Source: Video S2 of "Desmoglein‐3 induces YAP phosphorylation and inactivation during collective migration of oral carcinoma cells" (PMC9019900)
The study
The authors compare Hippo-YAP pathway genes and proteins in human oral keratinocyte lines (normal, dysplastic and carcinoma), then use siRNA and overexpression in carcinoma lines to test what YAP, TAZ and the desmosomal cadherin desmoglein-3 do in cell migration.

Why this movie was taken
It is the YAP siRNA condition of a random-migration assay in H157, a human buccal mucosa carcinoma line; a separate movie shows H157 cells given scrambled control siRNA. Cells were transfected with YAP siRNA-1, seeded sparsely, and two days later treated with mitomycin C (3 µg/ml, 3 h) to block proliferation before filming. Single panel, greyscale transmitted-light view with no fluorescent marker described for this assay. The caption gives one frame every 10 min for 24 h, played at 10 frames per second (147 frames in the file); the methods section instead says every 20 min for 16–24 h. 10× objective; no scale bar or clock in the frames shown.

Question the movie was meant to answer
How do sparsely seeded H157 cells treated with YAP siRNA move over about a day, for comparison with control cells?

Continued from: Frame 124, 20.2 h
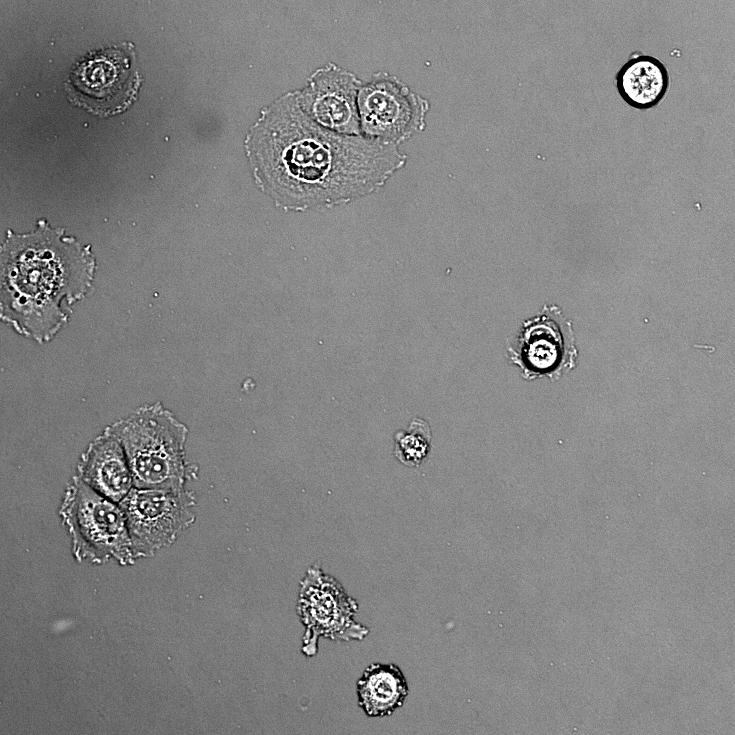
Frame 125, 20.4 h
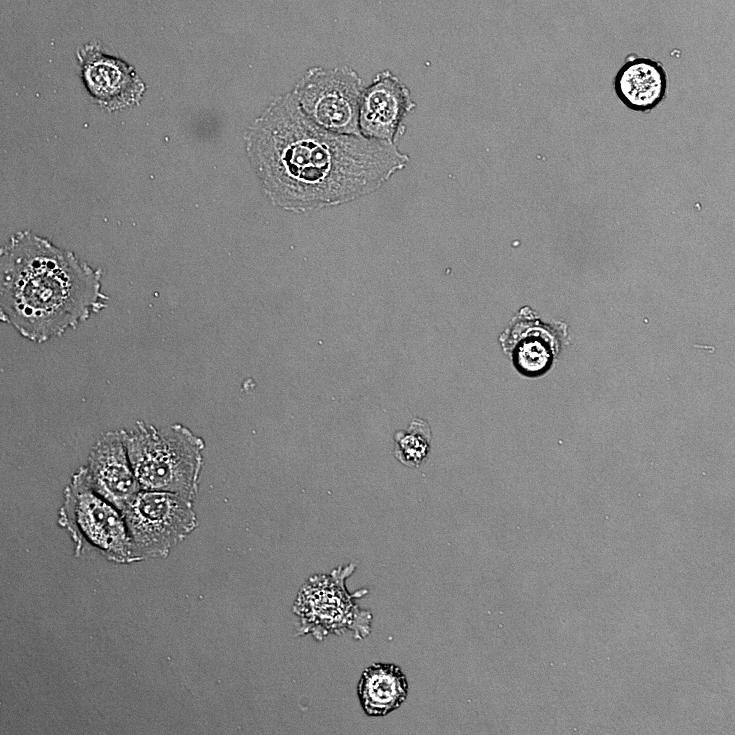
The surviving upper-left cell contracts within one frame interval, so losing its partner has not left it with a steady front. It draws its broad skirt into a compact body with a small ruffled tuft at one end and a lamella opposite, and its nucleus hardly moves. The lower vacuolated cell likewise pulls in both arms and sprouts short projections on other sides, again without travelling.

The left-edge cell goes the other way: lamella fills the notch in its margin and its nucleus shifts slightly inward, while spikes at the far edge could be filopodia or retraction fibres.

The former doublet's sphere now bulges beyond its partner, whose skirt is confined to the opposite side. This fits a shed cell still tethered, though contraction of the partner may simply expose it.

In the trio, the right cell narrows and the large cell's outer corner sharpens, probably under actomyosin tension. In the four-cell island, the top cell trades upper edge for outward spread. Junctions in both hold.

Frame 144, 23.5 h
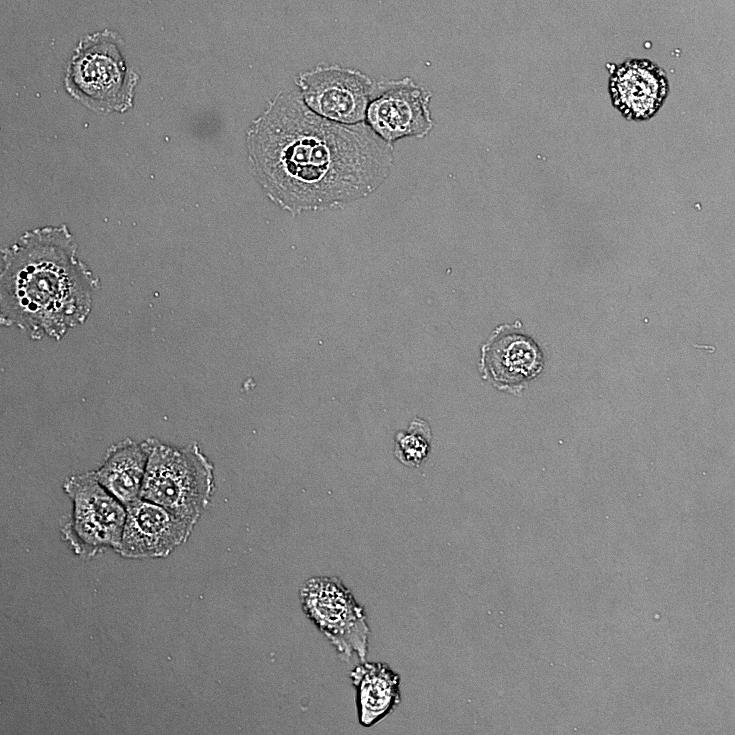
The former doublet finishes shedding its dead or dying cell: the sphere rides on its partner at 21.4 h and is gone by 22.0 h. The survivor, its nucleus now clear, regrows a nearly complete skirt by 23.0 h, then draws part of it in. As in the upper-left pair, losing a neighbour leaves a cell that can spread but has no lasting front.

The upper-right sphere stays smooth until 22.5 h, then turns dark and blebbed all over by 23.0 h. With no furrow seen after more than seven hours, death following mitotic arrest is likely, though abnormal mitotic exit could also give blebs.

The lower vacuolated cell nearly reaches the rounded cell at 21.4 h, touches it with a narrow arm at 22.7 h, lets go within one frame, then stretches an arm onto it again by 23.5 h. The rounded cell had already become pointed at 22.0 h, with no visible link, so its own adhesion and contractility probably shape it.

The four-cell island keeps turning as a unit, by about 20° since 20.4 h, in the direction that undoes its early rotation, so the former bottom cell now lies outermost on the left and spreads there while the island's upper edge retracts. The trio's right cell swings outward as the large cell's sharp corner relaxes. Junctions in both hold.

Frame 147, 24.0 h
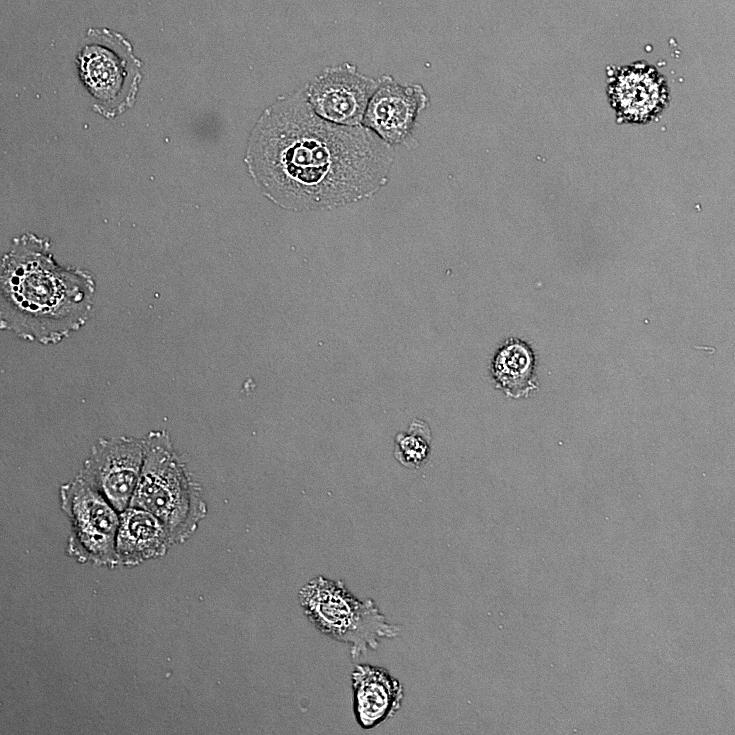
The lower vacuolated cell loses its hold on the rounded cell within one frame interval, so this contact, like the one at 22.7 h, is far briefer than the one near 6 h. It replaces the arm with a ribbed fan on a neighbouring side, contracts to a spiky body by 23.8 h, then fans again toward the same side; its body stays put. Actin assembly restarts within minutes, while adhesions probably fail before traction can carry the nucleus.

The left-edge cell contracts to a concave, spiky star at 23.8 h and respreads by 24.0 h, leaving a notch. The doublet survivor draws in its skirt; the upper-left survivor keeps a lamella along one flank. In the four-cell island, the right-hand cell spreads down around the bottom cell without breaking junctions. The upper-right cell's blebbed outline grows more ragged, favouring death.

Over the day, these cells remodel vigorously but mostly travel little. In the scrambled-siRNA movie some cells do travel several cell widths while others stay put, so the contrast points toward poorer travel with YAP siRNA, but one field of each cannot prove that YAP depletion causes it.

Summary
These carcinoma cells rebuild their edges far faster than they travel. Actin assembly probably pushes out each lamella and actomyosin contraction withdraws it, often within 10-30 min. In single cells, fronts keep changing sides, so nuclei gain little ground. The lower vacuolated cell cycled all day, and its grips on the rounded cell (about 6, 22.7 and 23.5 h) failed.

Junctions, probably cadherin-based, turned these competing fronts into shared movement. The upper-left pair and the trio rotated by 4.9 h, and the trio later partly reversed. The doublet advanced modestly until 12.7 h. The four-cell island turned about 40° one way between 2 and 8 h and about 40° back between 18.6 and 24.0 h; its cells slid along shared borders but never separated. The trio and the four-cell island also spread, each gaining nearly half its starting footprint.

Cells were also lost late. The upper-right cell rounded at 15.5 h and blebbed all over by 23.0 h, probably dying. The upper-left pair and the doublet each shed a cell, gone by 19.9 and 22.0 h. Both survivors respread, without a lasting front.

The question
YAP siRNA-treated H157 cells protrude actively but travel little. Comparing 0.0 and 24.0 h, most nuclei lie within about a cell width of where they began. The trio's small outer cell ended furthest away, just over one cell width, by sliding round its neighbours; the doublet made some ground until 12.7 h, but its survivor ended nearer the start. Unstable polarity, rather than absent protrusion, seems to limit travel, as the lower vacuolated cell shows at 4.9, 11.0 and 24.0 h.

In the scrambled-siRNA movie, a large island turns and shifts about three cell widths, and one cell leaves its partner on a long tether and goes about four. Another control pair hardly moves but doubles its footprint. This fits work in other cells in which YAP loss reduced adhesion, spreading and migration (PMC5440673). The fields are not matched, though: the main control traveller is a much larger island, and control pairs also rotate in place for hours. More fields and confirmed knockdown are needed. Early retraction and late rounding occur in both movies, so neither is specific to YAP siRNA. YAP knockdown raised apoptosis in another oral carcinoma line (PMC5787498), but mitomycin and transfection stress remain possible causes of the deaths, which would distort late tracks.

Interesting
First, islands rotate in both directions, with borders lengthening and shortening, without separating. Junctions may transmit traction while remaining remodelable; unconfined epithelial colonies of another line also rotate spontaneously (PMC9943890). I am confident of the movement, less so of the mechanism. Desmoglein-3 or E-cadherin knockdown with traction microscopy, compared with control islands, would test it.

Second, the upper-right cell rounded, showed a bar like a metaphase plate in two successive frames (16.4-16.6 h), never visibly divided and then blebbed. It may have escaped the mitomycin block with damaged DNA and died after mitotic arrest. A spread control cell also rounds just before 24 h, so such rounding does not need YAP loss. My confidence is moderate. Histone-GFP with a caspase reporter, with and without mitomycin and YAP siRNA, would separate arrest from direct death.

Third, the trio's large cell holds two round bodies side by side amid its vacuoles, each with one bright nucleolus-like spot, and may be binucleate; it kept a broad lamella with almost no travel. Polyploidy could favour stable spreading, but a folded or lobed nucleus could look similar. My confidence is low to moderate. DNA and lamin staining, then speed plotted against DNA content, would test it.

